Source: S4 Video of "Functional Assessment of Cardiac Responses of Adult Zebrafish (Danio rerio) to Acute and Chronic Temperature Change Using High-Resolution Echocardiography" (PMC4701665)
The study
The authors use high-frequency ultrasound to image the hearts of living, anaesthetised adult zebrafish kept at 28°C (warm-acclimated, WA) or 18°C (cold-acclimated), and measure heart structure and function at both temperatures.

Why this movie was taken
It is one of the long-axis B-mode (greyscale ultrasound) recordings used to trace the ventricle. By file order it is a WA fish cooled from 28 to 18°C over about 12 min and held 2 min before imaging; the frame label "WA_ZF_1" fits, but temperature is not printed. The fish (genotype not stated) lies ventral side up under the probe, in MS-222 plus isoflurane. There is no dye; brightness is echo strength. Single panel, with printed labels for ventricle, atrium and bulbus arteriosus. The right-hand scale is depth, 4.4 to 7.9 mm; frequency 48 MHz. The printed counter runs 1/91 to 91/91, with a "1/2X" playback mark; the file has 52 frames. No clock is printed; acquisition was 20 to 120 frames per second, exact rate not given.

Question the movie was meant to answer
How do the heart chambers move, and how do ventricle size and shape vary over the heartbeat, in a warm-acclimated fish at 18°C?

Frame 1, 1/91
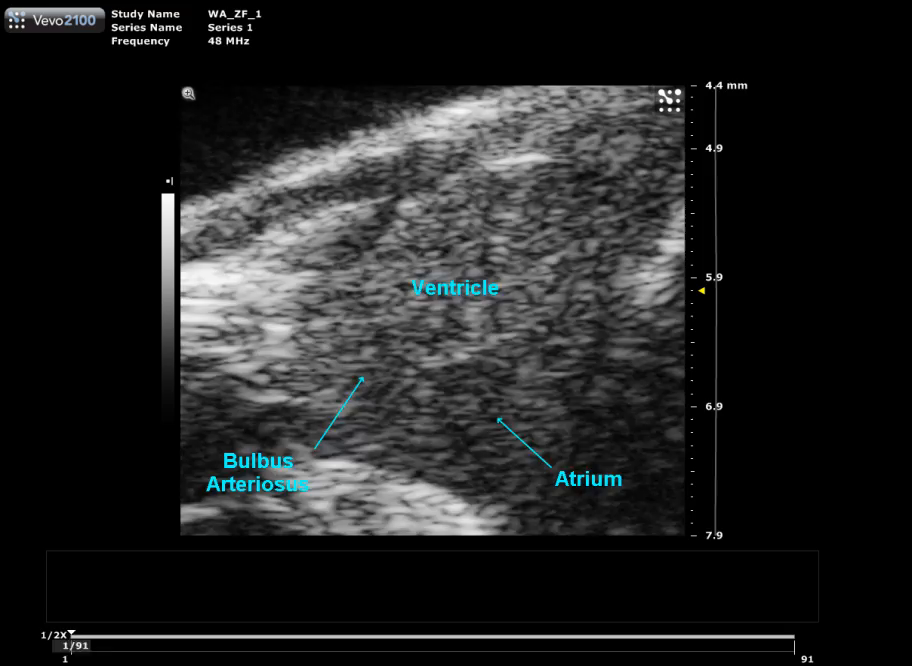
The heart of a living zebrafish is a pump in series: blood passes from the sinus venosus into the thin-walled atrium, through the atrioventricular valve into the muscular ventricle, and out through the elastic bulbus arteriosus toward the gills. The fish lies ventral side up, so the ventricle sits just beneath the bright ventral body wall, the atrium lies deeper (dorsal), and the bulbus lies deep and toward the head. In zebrafish generally, pacemaker cells at the venous pole start each beat, and calcium entry and release then drive contraction of the myocytes. Acute cooling slows pacemaker currents, calcium handling and cross-bridge cycling, so a heart set up for 28°C should beat more slowly at 18°C, with longer filling. The movie tests how that beat reshapes the chambers.

At present the ventricle lies between the body wall and a row of short bright streaks near 6.45 to 6.55 mm, on the side where the atrium joins it, so the streaks probably mark the atrioventricular junction. A dark cleft separates its head-facing shoulder from the tapering line of tissue beside it. A shoulder standing clear of its neighbour would suit a contracted ventricle, but one frame cannot fix the phase. Trabecular muscle and blood, rich in nucleated red cells, probably both scatter at 48 MHz, leaving no clear wall-lumen border; atrium and bulbus are poorly outlined.

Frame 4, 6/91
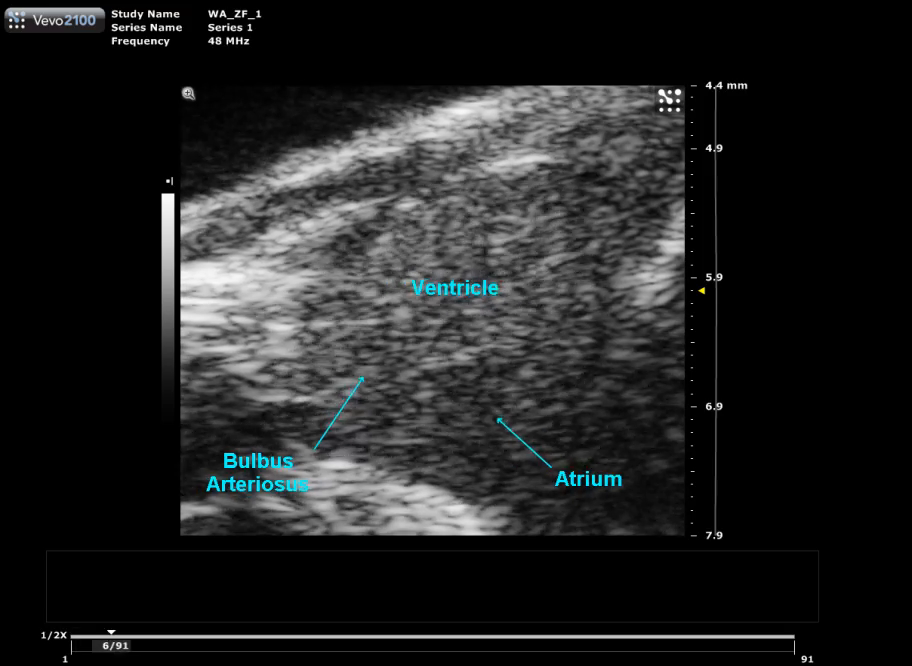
The ventricle is still small but its head-facing shoulder begins to move outward, as relaxing muscle would allow. The shoulder shifts headward by about 0.04 mm and the dark cleft beside it starts to fill, while the streaks on the deep edge near 6.5 mm move by no more than 0.01 mm and the ventral body wall holds still. The atrioventricular junction is therefore not yet being pushed away, and whether blood is entering cannot be told: relaxing myocytes can change the chamber's shape before much blood arrives.

Inside the chamber, part of the speckle persists from count to count and part is replaced, so muscle and the blood in its trabecular spaces are moving only slowly. Slight slip of the heart through the image plane could imitate a shift this small. If the counter marks acquired frames, about 0.04 to 0.25 s has passed.

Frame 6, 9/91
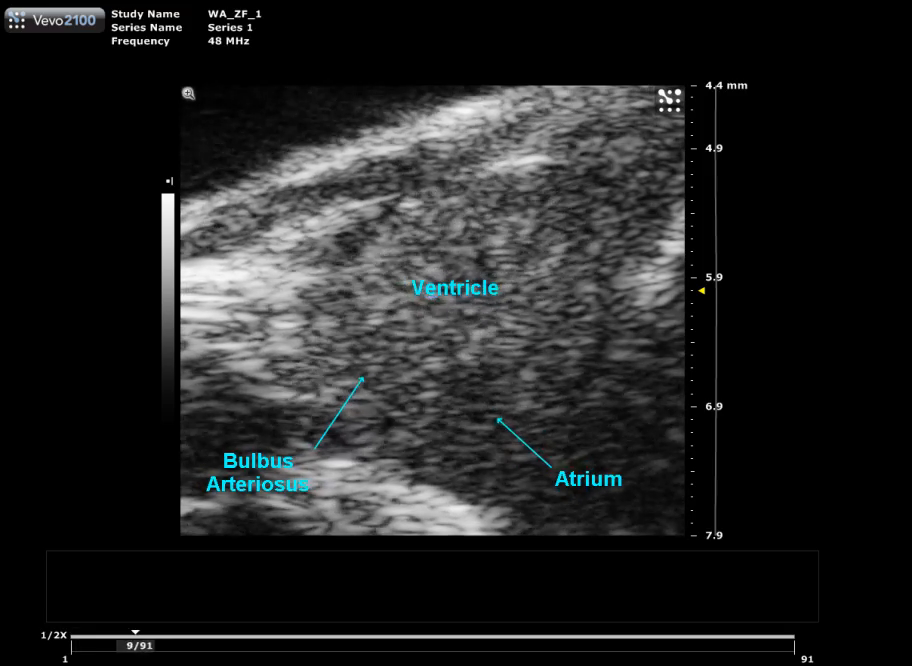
The ventricle goes on relaxing at its shoulder while the tissue on the head side of the heart starts to move as a block. That tissue, with the echoes deep to it, rises ventrally by about 0.02 to 0.035 mm and pushes tailward by about 0.02 mm in these three counts, and the bright streaks near the bulbus travel with it. The body wall over the head side rises about 0.01 mm too, but the tissue beyond the ventricle's tail-facing side hardly moves, so this is a local pull and not a shift of the whole fish.

The shoulder sits about 0.05 mm headward of where it began, against the push, and the cleft beside it narrows further. The atrioventricular streaks keep their depth, so the ventricle is changing shape more than filling.

A gill-ventilation stroke would move head-side tissue like this; so might the heart tugging on its outflow tract. Three counts span about 0.025 to 0.15 s if they are acquired frames.

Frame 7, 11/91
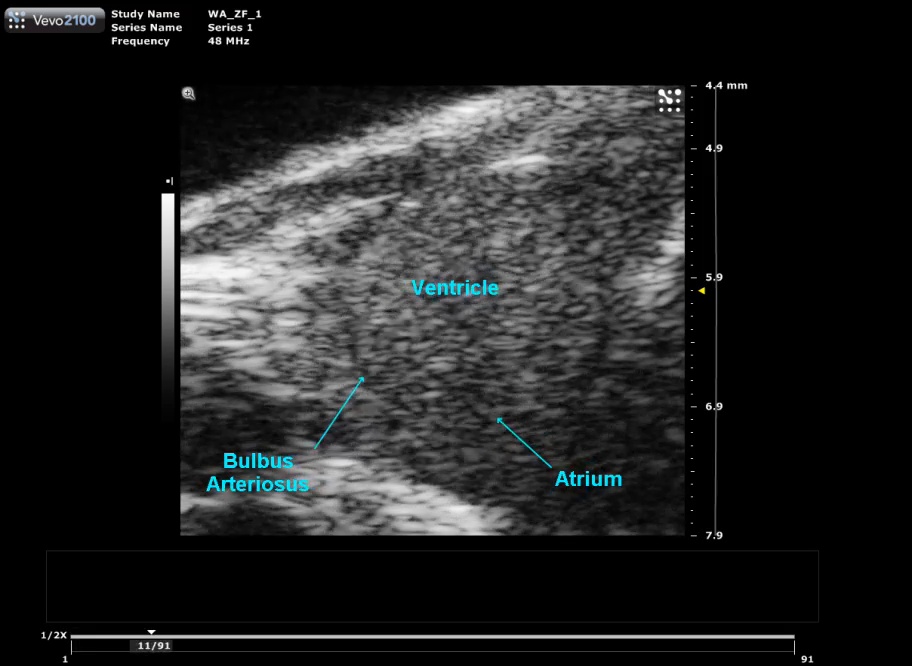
The heart is being carried tailward and slightly ventrally with the head-side tissue, while the ventricle keeps relaxing. Head-side tissue rises another 0.02 to 0.03 mm in two counts, and the streaks beside the bulbus and at the atrioventricular junction are now displaced about 0.07 mm tailward. The ventricle's tail-facing wall moves tailward as well, by about 0.01 to 0.02 mm, yet its shoulder creeps headward, so the chamber is widening slightly between its two sides. The cleft at the shoulder loses part of its darkness.

Speckle near the atrioventricular junction is replaced faster than before. Blood beginning to move there would do this, but the junction is also being shifted through the image plane, so inflow is not shown. The patches near the bulbus change because that tissue is moving, and need not mean that blood is entering it; no bulbar wall moves outward.

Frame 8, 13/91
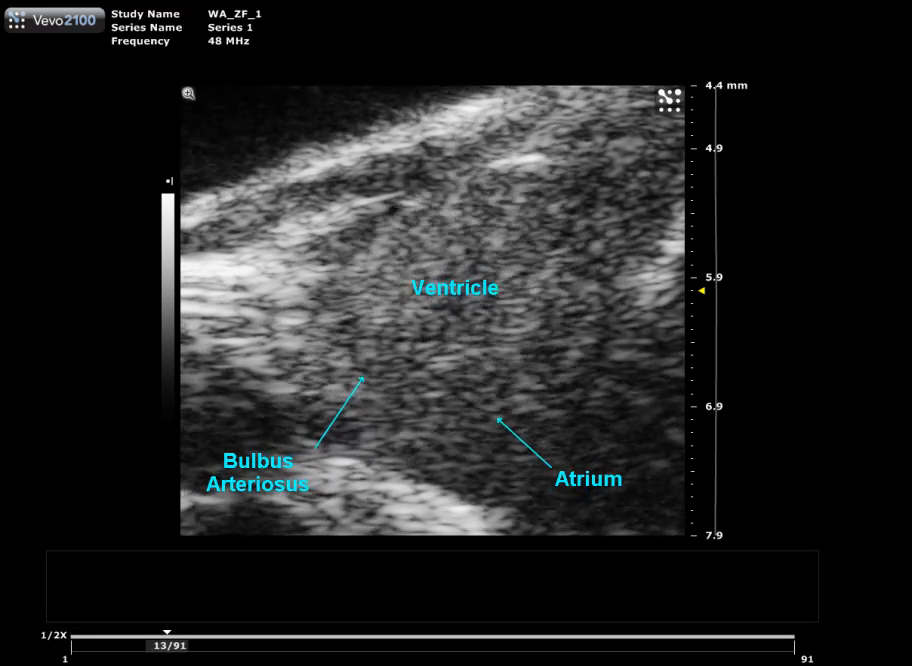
The ventricle's shoulder comes back against the tissue line, closing most of the dark cleft that separated them, as expected of a relaxing wall. Speckle throughout the chamber is replaced faster now than at any time since the start, so muscle, blood or both are moving quickly inside. The deep edge at the atrioventricular junction still lies within about 0.02 mm of its first depth, so the change is mainly one of shape, with little sign yet of inflow pushing the junction away.

Head-side tissue keeps rising, to about 0.06 to 0.1 mm ventral of its first position, and carries the junction tailward. Some of the speckle replacement must come from that sliding, so it cannot all be read as blood flow. The small dark spot under the tip of the tissue line is the last of the closing cleft or a speckle gap; it is too small to tell which. The bulbus does not visibly expand.

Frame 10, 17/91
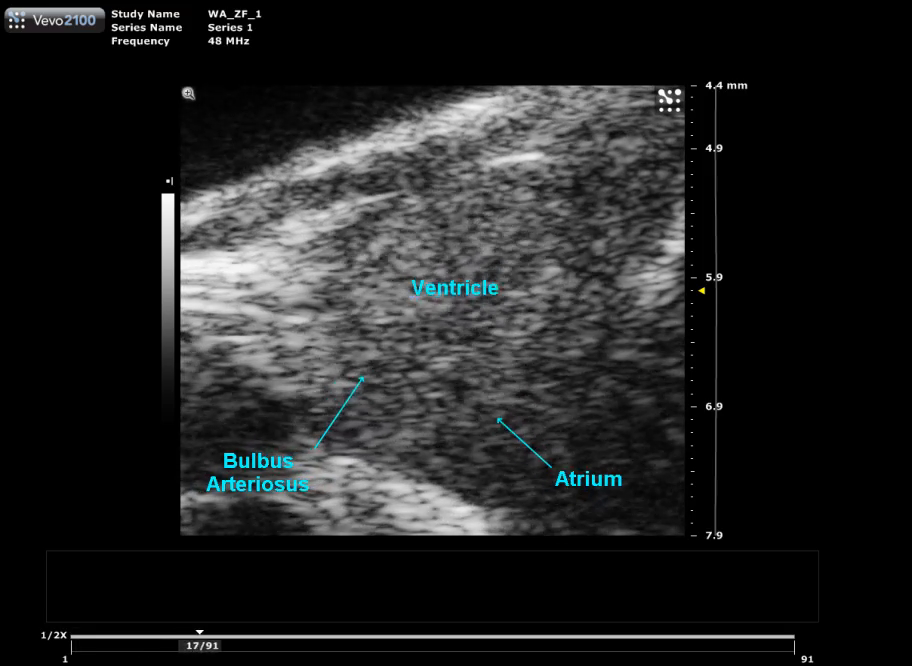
The ventricle has widened, and its early relaxation seems to be ending. Its tail-facing wall moves tailward by about another 0.03 mm, and its shoulder holds its ground although the head-side tissue pushes tailward by about 0.1 mm. The two sides are now roughly 0.1 mm farther apart than at the start. The deep edge has begun to edge dorsally, by about 0.03 mm, as it should if blood is entering from the atrium. The dark spot under the tissue line has filled in.

The head-side shift reaches a plateau of about 0.08 to 0.1 mm ventrally after rising over some ten counts, with the overlying body wall lifted about 0.04 mm. It is therefore real tissue motion, probably a gill-ventilation stroke, although a tug from the heart could contribute.

Speckle replacement slows by 17/91, so the quickest rearrangement is over. If counts are acquired frames, about 0.13 to 0.8 s has passed.

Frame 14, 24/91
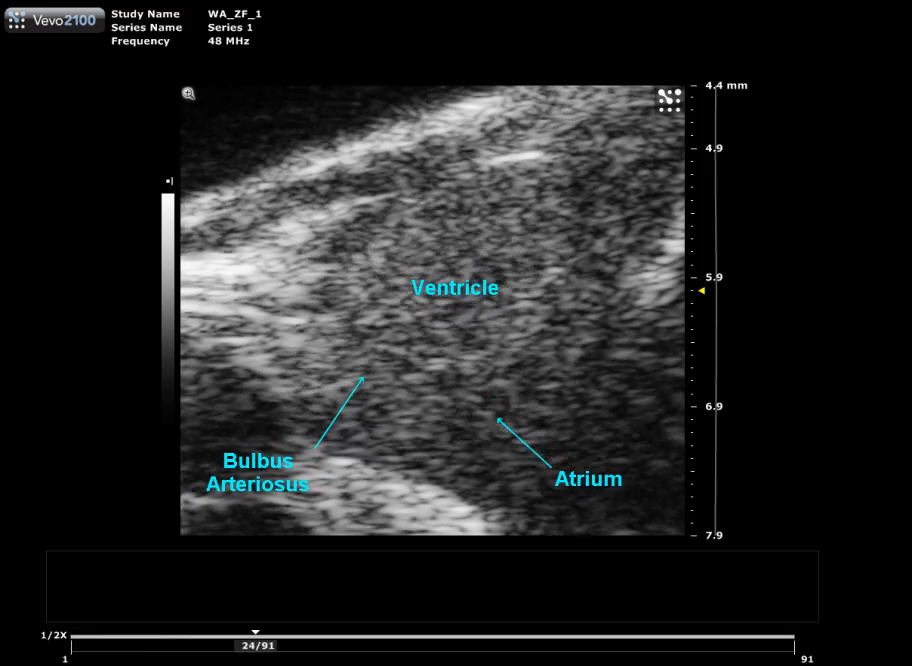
The ventricle fills slowly. Its deep edge creeps dorsally to about 0.05 mm from its first position, and its shoulder moves headward by about 0.02 mm while the tail-facing wall keeps the ground it gained. The speckle inside holds together better than during 11/91 to 15/91, so muscle and blood now move gently, as in the slow middle part of diastole.

Head-side tissue passes its peak near 18/91 to 20/91 and starts to sink back, more slowly than it rose, and the heart drifts headward with it. A quick push followed by a slow recoil would suit a ventilatory stroke relaxing passively. This drift accounts for some changes near the tissue line and the bulbus, so they need not report cardiac events; the bulbus itself does not visibly widen.

If counts are acquired frames, about 0.2 to 1.15 s has passed. A long, slow filling phase is what a cooled heart should show, but without a timed comparison cooling cannot be credited.

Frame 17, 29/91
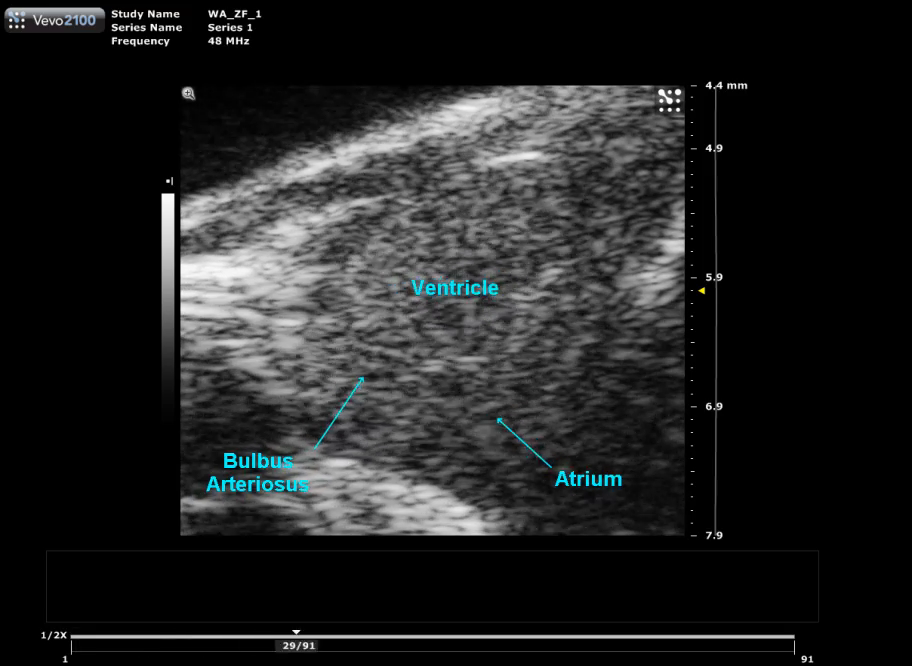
The ventricle goes on filling slowly. Its shoulder moves another 0.03 mm headward, its deep edge sinks about 0.01 mm farther from the body wall, and its tail-facing wall stays where it is, so the chamber keeps widening by small steps. The bright streaks near 6.5 to 6.6 mm persist along the atrioventricular side, which fits solid junctional tissue.

Speckle just at this junction is replaced faster than speckle in the body of the ventricle. A gentle stream of blood entering from the atrium would do this, and in a colour-flow recording of a fish with the same label at 18°C the weak early inflow crosses at this place; here flow itself is not measured.

The head-side tissue continues to sink back, by about 0.02 mm, carrying the heart headward, so part of the shoulder's shift is passive. The bulbus neither widens nor visibly recoils. If counts are acquired frames, about 0.23 to 1.4 s has passed.

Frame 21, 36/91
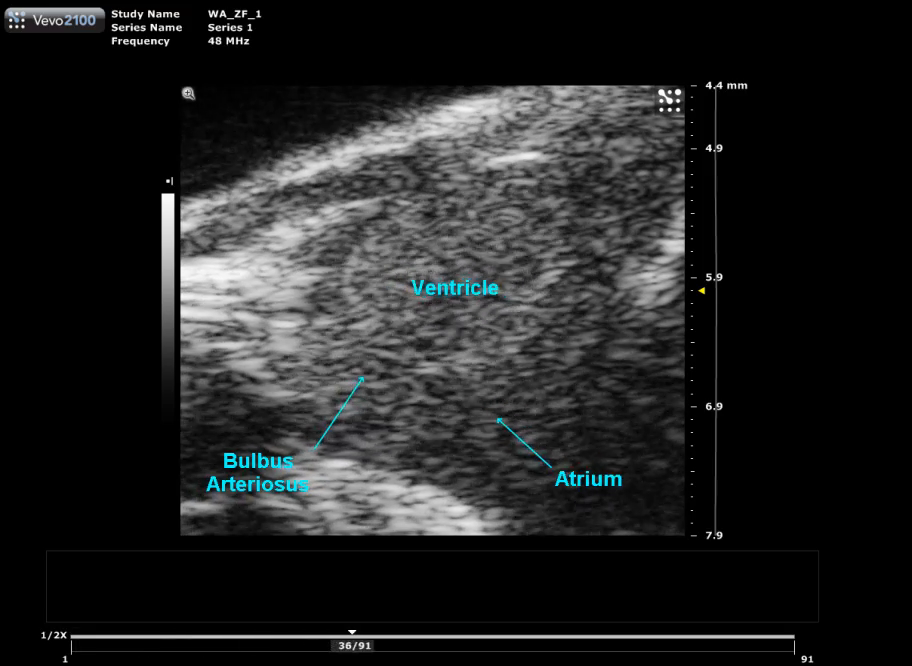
The ventricle is close to the end of its slow filling and its contents are nearly at rest. Speckle in the chamber and beside the outflow now holds together from count to count better than at any time since the movie began, and it lines up in curved streaks along the head-facing wall. Muscle and blood are therefore moving slowly and together, as in a diastolic pause.

The shoulder has drifted about another 0.03 mm headward and the tail-facing wall about 0.02 mm tailward, so the chamber is still widening and not shortening. The clearer curve of its head-facing margin is the wall of a fuller chamber. The deep edge sits about 0.07 mm dorsal of its first position.

The head-side tissue is still sinking back, now about 0.03 mm from where it started. The bulbus does not widen. If counts are acquired frames, about 0.3 to 1.75 s has passed.

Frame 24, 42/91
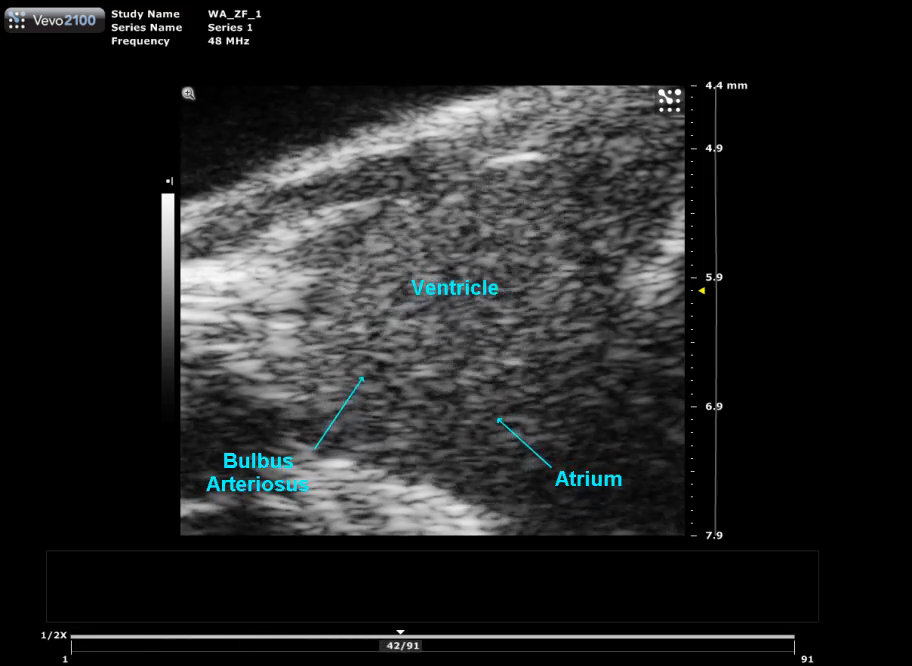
The diastolic pause ends abruptly, and the atrium probably begins to contract. Speckle stays coherent to about 38/91, loosens by 40/91, and between 40/91 and 42/91 is almost wholly replaced at once in the atrium, at the atrioventricular junction and throughout the ventricle, while the body wall and the tissue around the heart keep their pattern. Fast blood flow spreading from the junction would scramble the echoes like this; a slow slide of the heart would not.

The ventricle starts to enlarge at the same moment. Its deep edge, which had been creeping, moves dorsally by a few hundredths of a millimetre near the outflow and perhaps 0.1 mm at the junction, and its tail-facing wall moves tailward by about 0.02 mm. In zebrafish, filling relies strongly on atrial contraction, and the junction moves dorsally in diastole (PMC5278526).

The atrial wall itself is not outlined, so its shortening is inferred. The bulbus does not widen.

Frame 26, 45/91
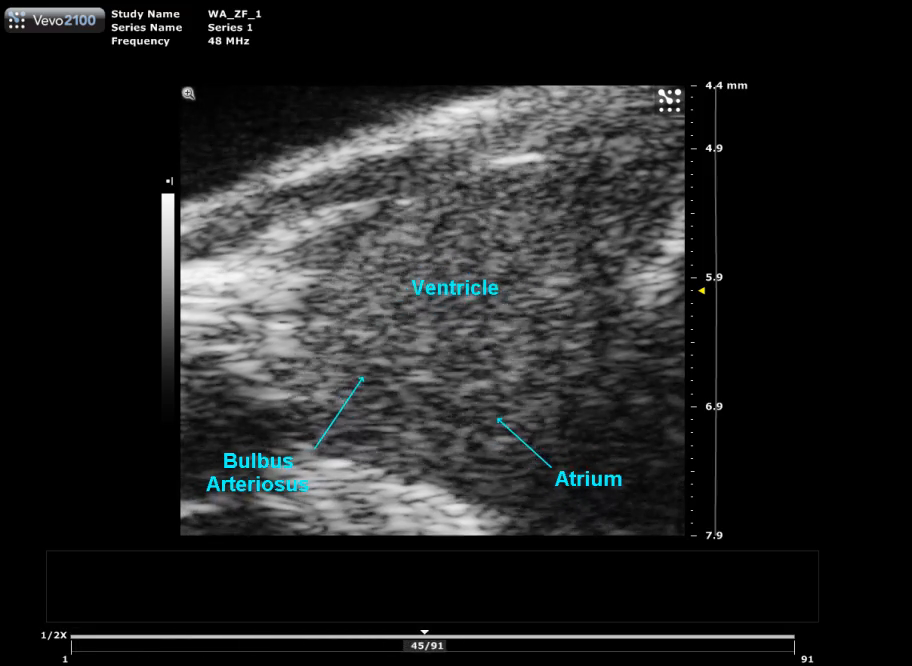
The ventricle is filling fast, probably driven by atrial contraction. Both its sides move outward together: the tail-facing wall goes about 0.04 mm tailward and 0.05 mm dorsally, and the shoulder about 0.04 mm headward. The deep edge sinks a further 0.04 to 0.08 mm away from the body wall, which itself hardly moves. The darker strip beyond the tail-facing side is thus next to an expanding wall and is no sign of one drawn inward.

At the atrioventricular junction no speckle pattern survives from 43/91 to 45/91, and the chamber's own speckle is largely replaced. That is where blood should be moving fastest. The mid-level speckle that now runs almost unbroken from atrium into ventricle would suit a stream of red cells crossing the open valve, although leaflets are not resolved.

A roll of the heart through the plane would be unlikely to move three walls outward at once. The bulbus does not widen.

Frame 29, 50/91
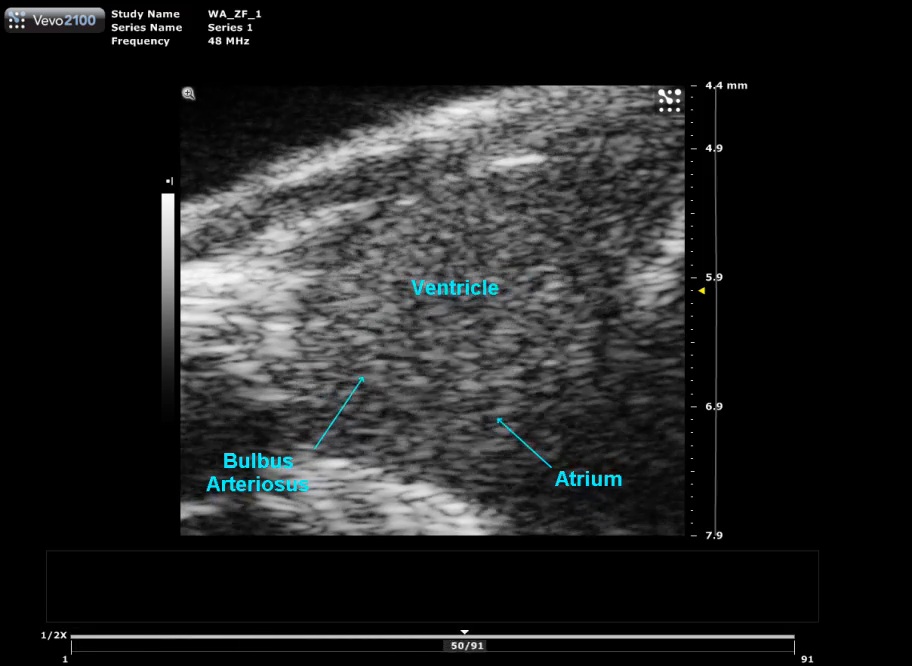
The ventricle approaches its fullest. Its deep edge reaches about 6.75 to 6.8 mm at the atrioventricular junction, roughly 0.25 to 0.3 mm dorsal of where it began, and its tail-facing wall has gone about 0.16 mm tailward and 0.15 mm dorsally. The shoulder lies about 0.2 mm headward of its first position and presses against the tissue line. Steps outward become small by 49/91 to 50/91, so filling is nearly done.

Speckle follows the same course: still scrambled at 47/91, coarser and more persistent by 50/91. Blood that entered quickly is slowing, and in a trabeculated ventricle much of it will now lie in the spaces between muscle strands.

The rapid phase has lasted about ten counts since 40/91, or 0.08 to 0.5 s if counts are acquired frames. The tracked speckle is renewed so quickly here that the sideways distances are less certain than the dorsal one. The bulbus does not widen.

